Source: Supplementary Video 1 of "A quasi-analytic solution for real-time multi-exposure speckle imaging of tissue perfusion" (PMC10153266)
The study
The authors develop a fast calculation (REMI; sREMI with spatial averaging) that turns laser speckle images at many exposure times into blood flow maps, and test it on simulated data and in a mouse.

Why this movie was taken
An anaesthetised mouse's brain surface was imaged while a green laser (about 500 µm wide, 1 mW, 60 s), with Rose-Bengal, was aimed at an arteriole to induce clotting. A green square marks when and where the laser is on. All panels are computed grey maps, not fluorescence. Large left panel: correlation time (shorter means faster flow; vessels look dark). Right, top: normalization parameter β, spatially smoothed; middle: fraction of light scattered by moving scatterers (ρ); bottom: scattering model (0 vessel-like, ordered; 1 parenchyma-like, unordered). Frames are 3-point moving averages. Printed clock 30.0 to 150.1 s, about 0.57 s per frame; no scale bar.

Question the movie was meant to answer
Do flow and the other mapped parameters change around the laser exposure, and if so where and when?

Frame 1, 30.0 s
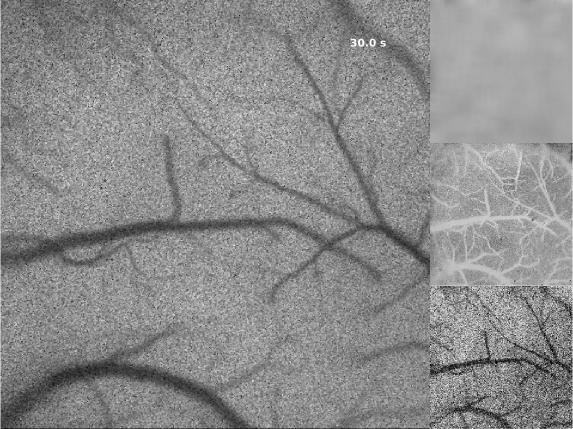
The mouse's cortical surface is being fed and drained by pial vessels: arterioles spread over the brain and send branches down into the tissue, capillaries exchange oxygen and glucose there, and venules carry the blood back. Moving red cells scramble the laser speckle, so each map reads their motion rather than vessel structure.

At 30.0 s the network is perfused and, with no laser marker showing, this is the baseline. The trunk crossing the mid-field, its branches and the large curved vessel below have short correlation times, meaning fast flow, while the parenchyma between them, supplied by slower capillaries, has longer ones. In the ρ map, moving cells dominate scattering in these trunks and also in fine twigs barely visible by correlation time, probably because those twigs carry slower blood. The larger vessels show ordered, vessel-like motion and the tissue mostly unordered motion. β is nearly uniform. Flow maps alone do not securely separate arterioles from venules.

The experiment will test whether this supply can be interrupted locally. Rose-Bengal excited by green light is known to generate singlet oxygen, which injures endothelium and makes platelets aggregate. A clot should lengthen correlation time in the target and perhaps downstream, although collateral arterioles could compensate.

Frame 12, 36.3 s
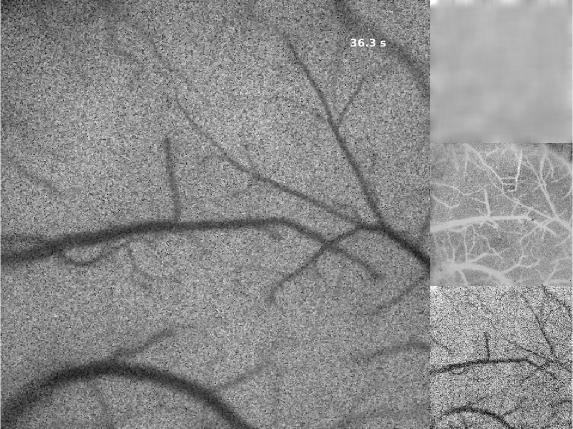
The cortex is still in its baseline state: the pial network keeps supplying and draining the tissue steadily, and no laser marker has appeared. The mid-field trunk, its side branch, the forked vessels and the large curved vessel keep their short correlation times, and the fine twigs in the ρ map remain filled with moving cells. No segment stalls or drops out, so nothing suggests clotting.

The scattering-model map does drift, with parenchyma reading more ordered around 33.5–34.1 s and more unordered again by 36.3 s. Because this shift spans most of the field and reverses, while the vessels barely change, it is unlikely to be a local vascular response. It may come from heartbeat or breathing altering red-cell speed or tissue motion between the exposures being combined, or simply from fitting noise; slow vasomotion is possible but not shown. A real response to the laser will have to be more local and longer-lasting than this.

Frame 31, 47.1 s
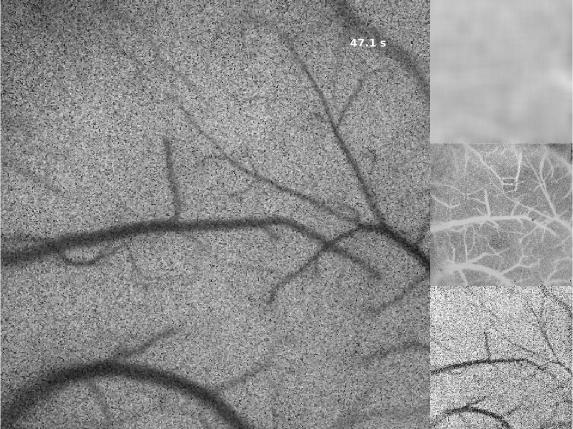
The cortex remains perfused at baseline, with no laser marker yet and no sign of clotting. The mid-field trunk, its upright side branch, the fork and the large curved vessel all keep short correlation times and strong moving-cell scattering, so red cells continue to pass through them without a lasting stall. The thinnest twigs fade in and out of the correlation-time map between neighbouring moments but remain traceable in the ρ map, so this looks like noise rather than capillaries or small vessels opening and closing.

At 47.1 s the parenchyma reads more unordered and the smaller vessels lose contrast in the scattering-model map, while β rises slightly across much of its map. Since the parameters are fitted together and the large vessels barely change, a breath, a small tissue movement or trading between fitted values is more likely than a change in blood supply. This extends the earlier drift and shows that field-wide, brief shifts occur without the laser.

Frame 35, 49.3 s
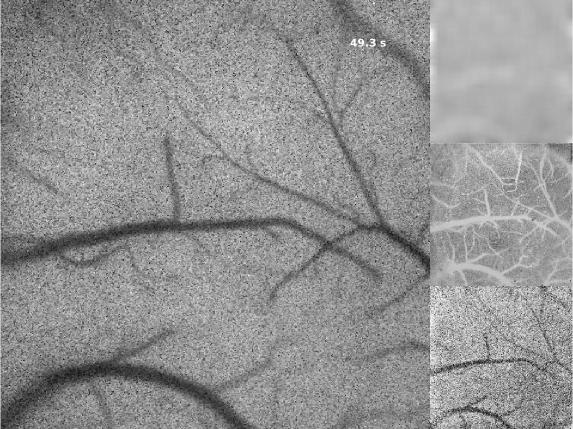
The cortex is still perfused at baseline, with no laser marker, and the pial vessels show no lasting change. Red cells keep moving fast through the mid-field trunk, its upright branch, the fork and the large curved vessel, whose short correlation times hold throughout.

The parenchyma's scattering reading swings back toward ordered motion, gradually from about 48.2 s and most clearly at 49.3 s, reversing the state seen at 47.1 s. A faint arc also appears in β over the large curved vessel, and tissue correlation time lengthens slightly over the whole field. The ρ map does not change: the low-ρ corner beside the broad upper vessel has been there since the first frame. Because β and the scattering reading move together while ρ holds, exchange between fitted values or a breath is likelier than capillaries changing their flow.

The scattering reading has now swung both ways more than once before any laser, so on its own it would be weak evidence of clotting.

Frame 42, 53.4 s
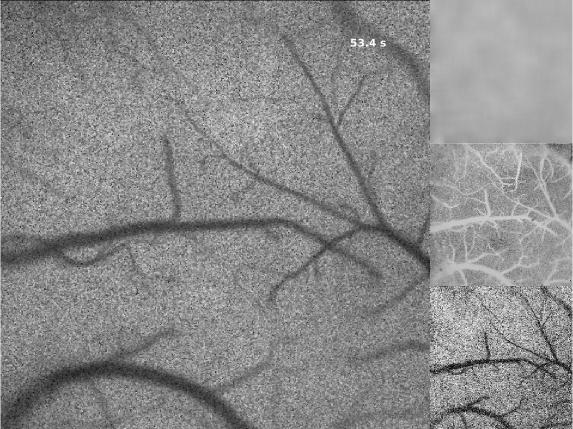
The cortex is still perfused at baseline, with no laser marker and no branch stalling. Red cells keep moving quickly through the mid-field trunk, its upright branch, the fork and the large curved vessel, and the ρ map keeps the same vascular tree.

What changes is how clearly the vessels separate from tissue in the scattering-model map. From about 51.6 s, and strongest by 53.4 s, the fork and smaller branches read as ordered, so their earlier faintness probably did not reflect lost flow. Parenchyma over the whole field shifts toward ordered, somewhat more beyond the fork, where it already read lower.

Over the same seconds the parenchyma's correlation time shortens by about 5% and the bands in β fade, while the vessels keep their places. A real rise in capillary flow is possible, but these joint shifts, without sideways displacement of the brain, fit better with exchange between fitted values or a breath. Even widespread scattering changes can therefore arise before the laser.

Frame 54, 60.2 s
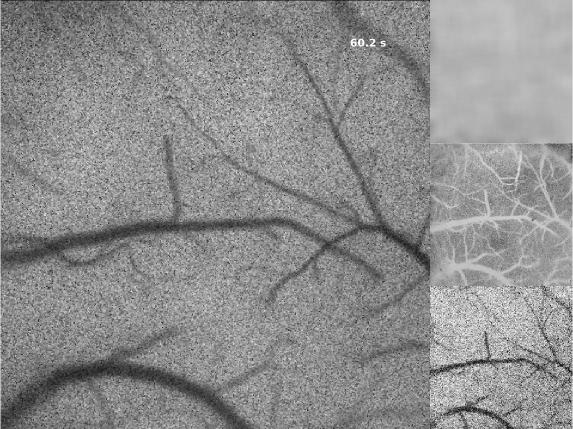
The cortex remains perfused at baseline, and no laser marker has appeared by 60.2 s. Red cells still move fast through the mid-field trunk, its upright branch, the fork and the large curved vessel, and the ρ map keeps the same vascular tree.

The ordered-motion reading that strengthened around 53.4 s has now reversed: from about 55.7 s the parenchyma returns to mostly unordered, and the thinner branches lose contrast in that map. The fork and the wavy vessel beside the trunk keep their usual contrast in correlation time, so these vessels have not slowed. β is slightly higher, again pointing to exchange between fitted values.

A small low-ρ spot where the trunk approaches the fork, present since the start, is probably a fitting fault rather than a clot, because correlation time there stays short without a break.

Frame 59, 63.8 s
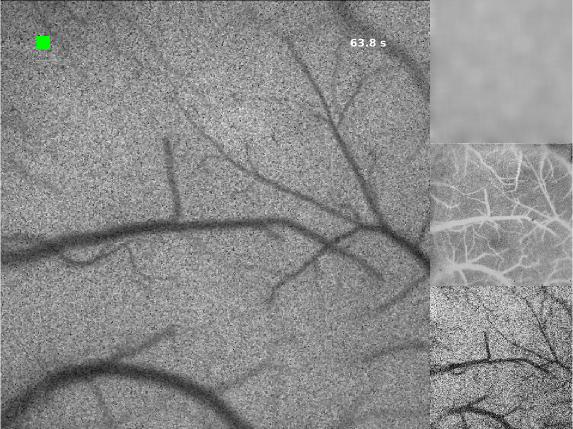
The laser has just come on, and the cortex is still fully perfused. The marker first appears at 63.2 s. It is best read as an on/off signal rather than the target's position, because the sister movie puts it at the same spot in the frame although the brain lies differently there; which arteriole is lit is not yet shown. Singlet oxygen should form as soon as light reaches circulating Rose-Bengal, but endothelial injury and platelet build-up usually take longer than this first second. As expected, red cells still move fast through the trunk, upright branch, fork and large curved vessel, and ρ keeps the same vascular tree.

The parenchyma reads more ordered, its correlation time shortens slightly, and fine branches near the fork stand out better. These shifts began around 61.3–62.3 s, before the marker, and cover the field, so they continue the baseline drift rather than show a laser effect. Clotting should slow flow, not speed it up.

The small low-ρ spot near the fork persists without a break in flow, so it is still unlikely to be a clot.

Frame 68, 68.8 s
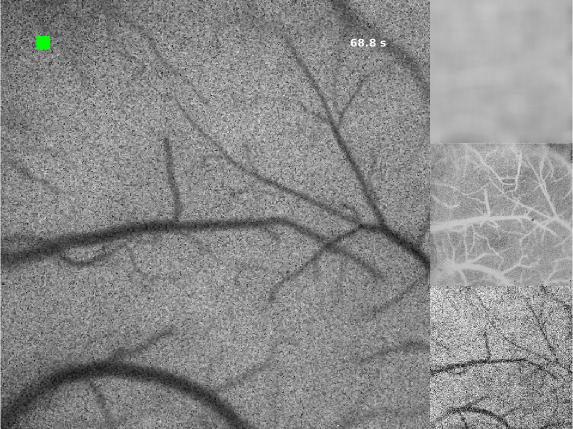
About 5.6 s into the exposure, the cortex is still perfused and no vessel shows a clot. Red cells still move fast through the trunk, upright branch, fork and large curved vessel, and through the long oblique branch that runs beside the broad upper vessel to the fork, with its side twigs. ρ traces the same tree, so any platelets gathering on injured endothelium have not yet narrowed a visible vessel enough to slow it. In other photothrombosis experiments occlusion commonly takes tens of seconds to minutes, so this lag is unsurprising.

Tissue correlation time is slightly shorter by 68.8 s, but across the whole field, so it gives no sign of local dilation or warming.

Parenchyma beyond the fork stays more ordered around 64.9–67.1 s, then returns to mostly unordered by 68.8 s as β rises slightly and a faint arc reappears over the curved vessel. This repeats the pre-laser swings, so it is probably fitting exchange. The low-ρ spot also persists without a flow break.

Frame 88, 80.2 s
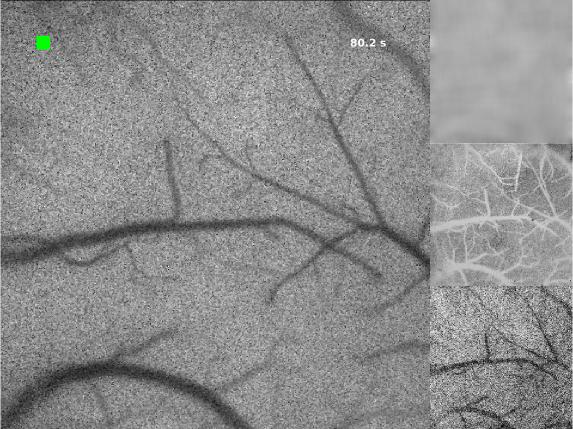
About 17 s into the exposure, the cortex shows its first local response. Between 76.0 and 78.5 s, some 13–15 s after the laser came on, ρ begins to fall around the oblique branch beside the broad upper vessel, where its side twigs join, and by 80.2 s a darker patch is forming there. A smaller share of the light is being scattered by moving cells, so small vessels and capillaries in this tissue are probably losing moving blood. The twig running from the branch point toward the broad vessel has lost about half its contrast in correlation time. This branch is therefore probably the targeted arteriole, although it still carries fast flow itself. Early platelet aggregation or constriction would both fit; the maps do not show which. Stray laser light is unlikely, because it would have acted at once.

Far away, the small vessel between the field edge and the trunk's near end also fades by about a third, for no evident reason.

The trunk, upright branch, fork and curved vessel hold. The parenchyma turns more ordered from about 78.5 s, but everywhere, as before the laser.

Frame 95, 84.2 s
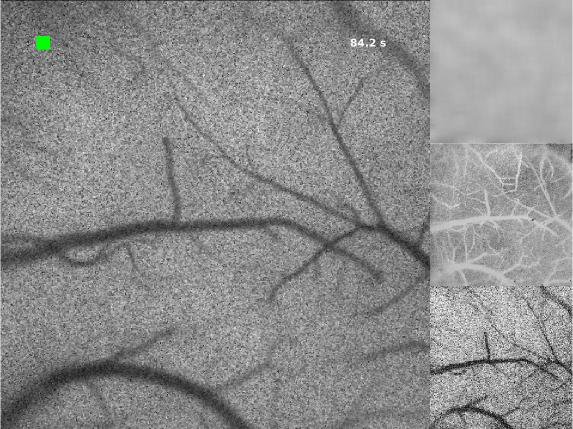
About 21 s into the exposure, the local deficit persists: ρ stays low around the branch point of the oblique branch and has not returned with the flicker elsewhere. Its fall slows between 81 and 84 s. The twig running toward the broad upper vessel remains at about half its baseline contrast in correlation time, and the thin twig on the other side of the branch is weaker too, while the branch itself keeps flowing with only a slight loss. Small vessels fed or drained here are probably slowing before the larger one does, either because platelets narrow them or because they constrict.

The trunk, upright branch, fork and curved vessel carry fast blood as before, and the thin vessel from the fork holds its contrast, so the response is confined.

The parenchyma returns to mostly unordered from about 81 s, with β rising slightly and tissue correlation time a little shorter across the field. Because the brain keeps its position and this swing is widespread, fitting exchange remains likelier than a capillary response for that part.

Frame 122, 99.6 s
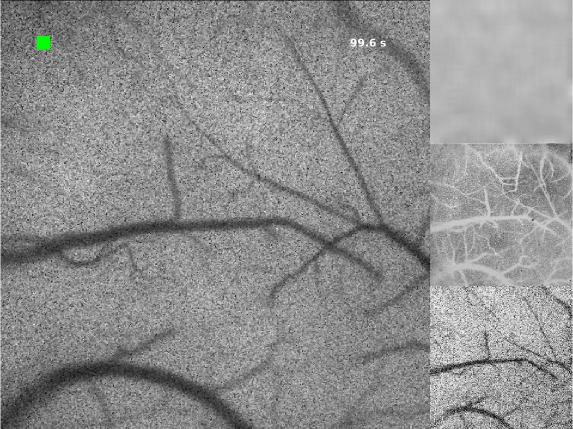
About 36 s into the exposure, the deficit around the oblique branch has deepened. Since 84.2 s ρ has fallen much further around its branch point, and the dark patch now stands apart from the surrounding tissue. The small looped twig beside the branch has lost more than half its contrast in correlation time, the twig toward the broad upper vessel stays weak, and the branch itself has lost roughly a tenth. Tissue here also no longer reads more ordered than the rest of the field, as it did at baseline. In other mouse work, arteriole occlusion raised static scattering in the stroke core and shifted the occluded vessel toward unordered motion [PMC7673709], so the direction fits slowing in the target's territory. A clot is probable but not itself visible.

The trunk, fork, large curved vessel, upright branch and the thin vessel from the fork keep their baseline contrast, so red cells still move fast through them.

Elsewhere parenchyma turns partly ordered up to about 97 s, then unordered again by 99.6 s, repeating the pre-laser swings.

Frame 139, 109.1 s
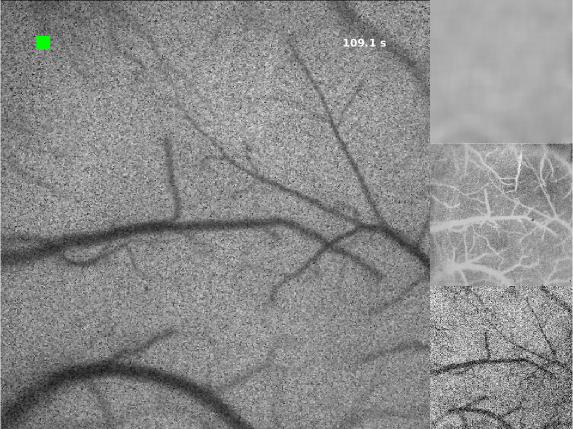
About 46 s into the exposure, the oblique branch's side twigs are slowing further while the branch still flows. By 109.1 s the curved side twig has lost about a quarter of its contrast in correlation time, the looped twig most of its contrast, and the twig toward the broad upper vessel about two thirds. The dark ρ patch around the branch point holds at its low level. A deficit that stays in one place through several field-wide swings is unlike the flicker, and progressive narrowing by platelets or constriction would produce it.

The trunk, fork, upright branch and large curved vessel keep fast flow, and so does the thin vessel from the fork.

From about 106 s, and strongest at 109.1 s, parenchyma across the field reads more ordered. β falls with it, as it did before the laser, so exchange between fitted values remains the likelier cause of that swing. The tissue around the branch point takes part less than the rest, which is consistent with moving cells being lost there.

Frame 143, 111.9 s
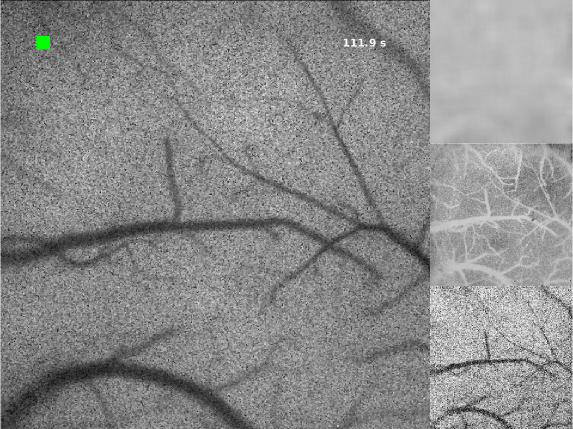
About 49 s into the exposure, the smallest twigs of the oblique branch have dropped out of the correlation-time map: by 111.9 s the looped twig and the twig toward the broad upper vessel can hardly be told from tissue, and the curved side twig has lost about a third of its contrast. Red cells in them have probably slowed close to the tissue's own rate. The branch that they join is paler too but remains continuous, so it is slowed at most modestly, not blocked. The dark ρ patch around the branch point persists.

The trunk, upright branch, fork and large curved vessel keep fast flow, and the thin vessel from the fork is unchanged, so the supply beyond the target's territory is intact.

The ordered-motion reading in the parenchyma reverses step by step from 109.8 s, and the tissue is mostly unordered again by 111.9 s as β rises. This pairing is the same as before the laser, so it is probably exchange between fitted values.

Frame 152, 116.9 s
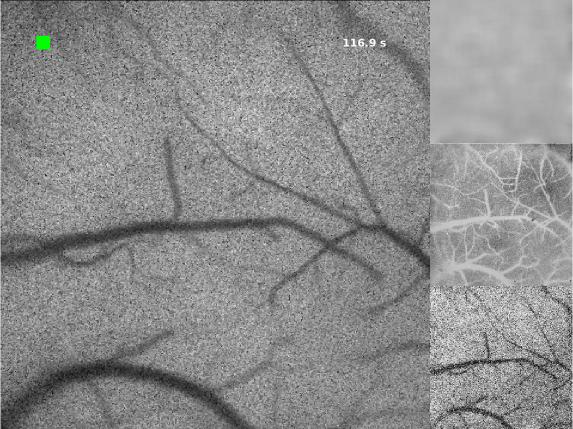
About 54 s into the exposure, the oblique branch itself has now slowed measurably. Its contrast in correlation time is down by nearly a fifth at 116.9 s, on both sides of the branch point, and ρ there has sunk further since 111.9 s. Its smallest twigs are still lost from the correlation-time map. The branch remains a continuous line, so red cells still pass; a growing but incomplete platelet plug, or constriction of the arteriole, would both leave this partial flow.

A second change appears far from the target. The small vessel between the field edge and the trunk's near end, which had partly recovered by 109–112 s, loses about half its remaining contrast by 116.9 s, although it is still outlined in ρ.

The trunk, upright branch, fork and curved vessel keep fast flow. The parenchyma turns more ordered from about 115 s everywhere, with the vessels in place, repeating the pre-laser swing.

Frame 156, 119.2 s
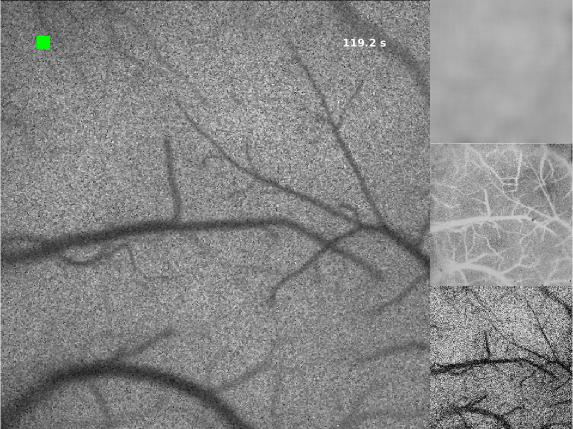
About 56 s into the exposure, the oblique branch stays slowed and ρ around its branch point reaches a new low. The fading of its tip toward the broad upper vessel, by more than a third in correlation time, belongs to this deficit, since this is the vessel the laser has affected. It is still continuous, so flow is reduced rather than stopped.

The small vessel between the field edge and the trunk's near end has almost vanished from the correlation-time map by 119.2 s. Red cells there have probably slowed nearly to the tissue's rate. It lies most of the field away from the target, so constriction, a passing stall or a change upstream are all possible.

The ordered-motion reading strengthens over most parenchyma, tissue correlation time shortens slightly everywhere, and ρ rises a little in tissue. These changes are field-wide and the vessels are not displaced, so faster capillary flow, movement during the exposures, or fitting exchange could each contribute. The trunk, upright branch, fork and curved vessel keep fast flow.

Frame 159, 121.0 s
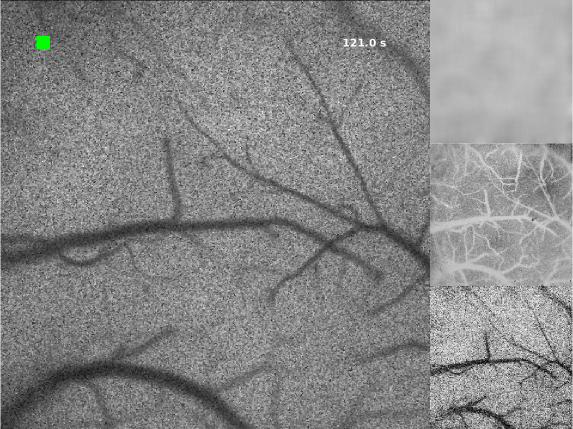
About 58 s into the exposure, ρ around the oblique branch's branch point is at its lowest so far, and the branch and its side twigs remain weaker than at baseline, the branch by about a tenth in correlation time and the curved twig by about two fifths. The tip of the branch has scarcely recovered. Flow in the target is therefore reduced but not cut off, and the tissue beside it probably holds the fewest moving cells seen yet.

The small vessel between the field edge and the trunk's near end can no longer be separated from tissue by correlation time, though ρ still draws it faintly. Slow or stalled cells could leave that signature.

The ordered-motion reading reverses over about two seconds from 119.8 s, while β rises, as in earlier swings. Tissue correlation time, however, keeps shortening across the field to its lowest value so far, which also reduces the contrast of the trunk and curved vessel. Movement or a brief rise in general perfusion could do this; it is not local to the laser.

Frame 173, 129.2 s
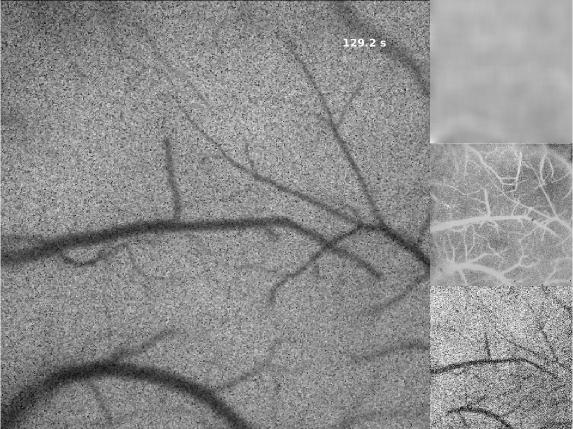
The laser has switched off, its marker gone by 121.7 s after about 58 s, and the deficit at the oblique branch outlasts it. At 129.2 s the dark ρ patch is still there, only about a fifth recovered, the branch is still paler in correlation time, and its looped twig is still missing. Persistence without light fits injury to the vessel, with platelets still adhering or the arteriole still constricted, rather than an optical effect of the beam. The branch remains continuous, so no occlusion has followed.

The small vessel between the field edge and the trunk's near end also stays absent from the correlation-time map. It is still outlined in ρ, with a brighter cluster at its end from about 124.8 s, so moving cells probably remain in it but travel slowly.

The trunk, upright branch, fork, curved vessel and the thin vessel from the fork keep fast flow. Parenchyma turns more ordered from about 125 s beyond the fork, as before the laser, and tissue correlation time lengthens back toward baseline.

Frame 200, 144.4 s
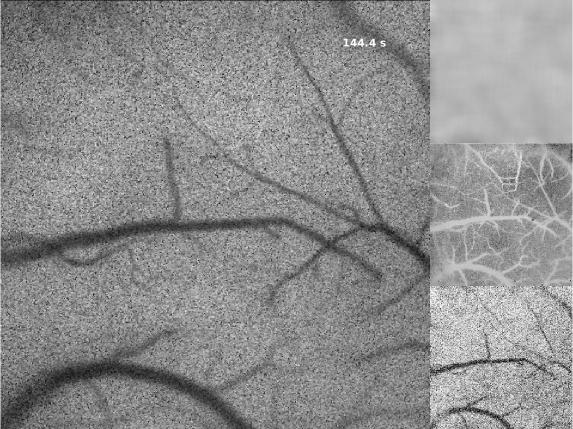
About 22 s after the laser went off, the oblique branch is recovering only partly. By 144.4 s ρ around its branch point has risen about a third of the way back from its lowest level, the lower part of the branch has regained some contrast in correlation time, and the looped twig is faintly visible again. The twig toward the broad upper vessel is still mostly lost. Loosening of a small platelet plug or relaxation of the arteriole would both allow this slow return. No delayed occlusion has appeared.

The small vessel between the field edge and the trunk's near end is still absent from the correlation-time map, while ρ draws it as a thin, continuous twig. Its cells are probably still present and slow.

The trunk, upright branch, fork and curved vessel keep fast flow. The parenchyma turns mostly unordered around 134 s, more ordered to about 141 s, then reverts by 144.4 s, with β following, so fitting exchange remains the likelier cause of the swings.

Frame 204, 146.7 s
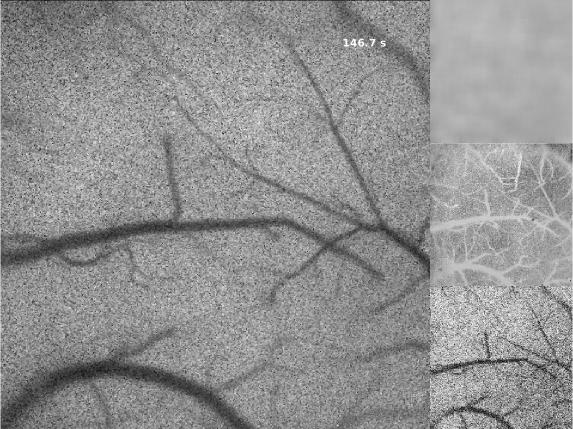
About 24 s after the laser went off, flow returns to the small vessel between the field edge and the trunk's near end. It begins to separate from tissue in the correlation-time map at about 145.5 s and by 146.7 s has regained roughly two fifths of its baseline contrast, after some 25 s of being lost. The slowing there was therefore reversible, which fits a passing stall or constriction better than a stable clot.

The oblique branch is unchanged: it flows continuously, slightly paler than at baseline, and the dark ρ patch at its branch point persists. The trunk, upright branch, fork and curved vessel keep fast flow.

The parenchyma turns more ordered over the same two seconds. β falls, ρ rises in tissue so the finest twigs stand out less, and tissue correlation time lengthens by about 5%. Faster capillary flow should have shortened it, so exchange between fitted values is the likelier reading.

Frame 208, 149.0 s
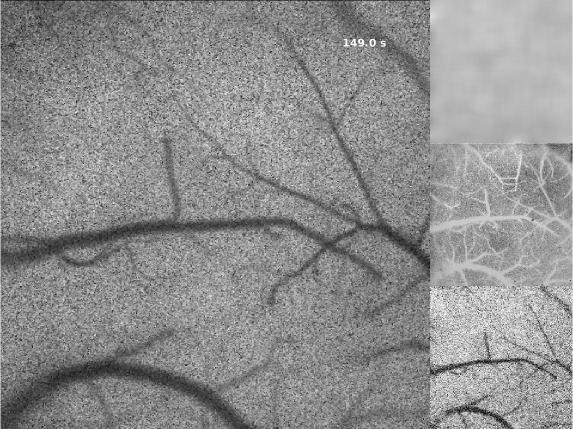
About 27 s after the laser went off, the oblique branch still carries blood but has not fully recovered. At 149.0 s its lower part remains slightly paler than at baseline, the curved side twig is still about a third weaker in correlation time, and the dark ρ patch around the branch point persists at roughly two thirds of its greatest depth. The 1 mW exposure therefore probably left a partial, lasting injury in this territory without blocking the arteriole.

The small vessel between the field edge and the trunk's near end goes on regaining contrast, to about three fifths of baseline. The trunk, upright branch, fork and curved vessel keep fast flow. The thin vessel from the fork is a little faint at its far end, as in earlier flicker.

The parenchyma's ordered reading, still present beyond the fork at 147.9 s, fades by 148.5 s and is mostly unordered at 149.0 s. β rises, ρ falls back in tissue and correlation time shortens again, reversing the whole set of changes seen at 146.7 s; fitting exchange remains likelier than a capillary response.

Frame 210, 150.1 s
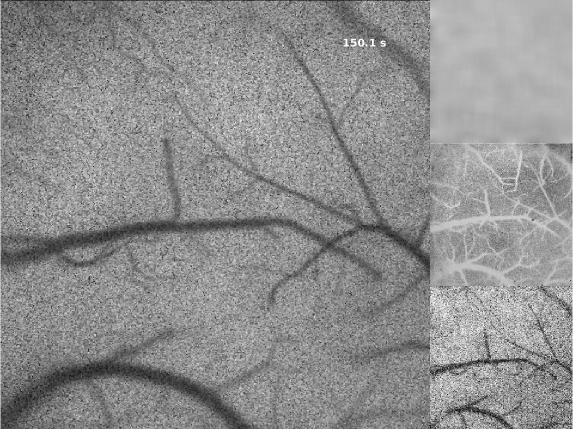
The cortex ends the recording with a small, persistent deficit around the oblique branch, about 28 s after the laser went off. At 150.1 s the branch is continuous and its upper part is back near baseline in correlation time, but the lower part is still nearly a tenth paler and the curved side twig about a third weaker; the twig toward the broad upper vessel is barely resolved. ρ around the branch point has recovered only about a third of its fall. Flow was therefore reduced, not stopped, and the smallest vessels recover least.

The small vessel between the field edge and the trunk's near end has regained about three fifths of its contrast. The trunk, upright branch, fork and curved vessel still carry fast blood.

The parenchyma turns more ordered in the last step, with β falling and correlation time slightly longer, as in earlier swings.

Overall, one change starts after the laser, stays in one place and outlasts it. Incomplete clotting of the target and its twigs is the probable cause, but constriction or tissue swelling cannot be separated from it in these maps.

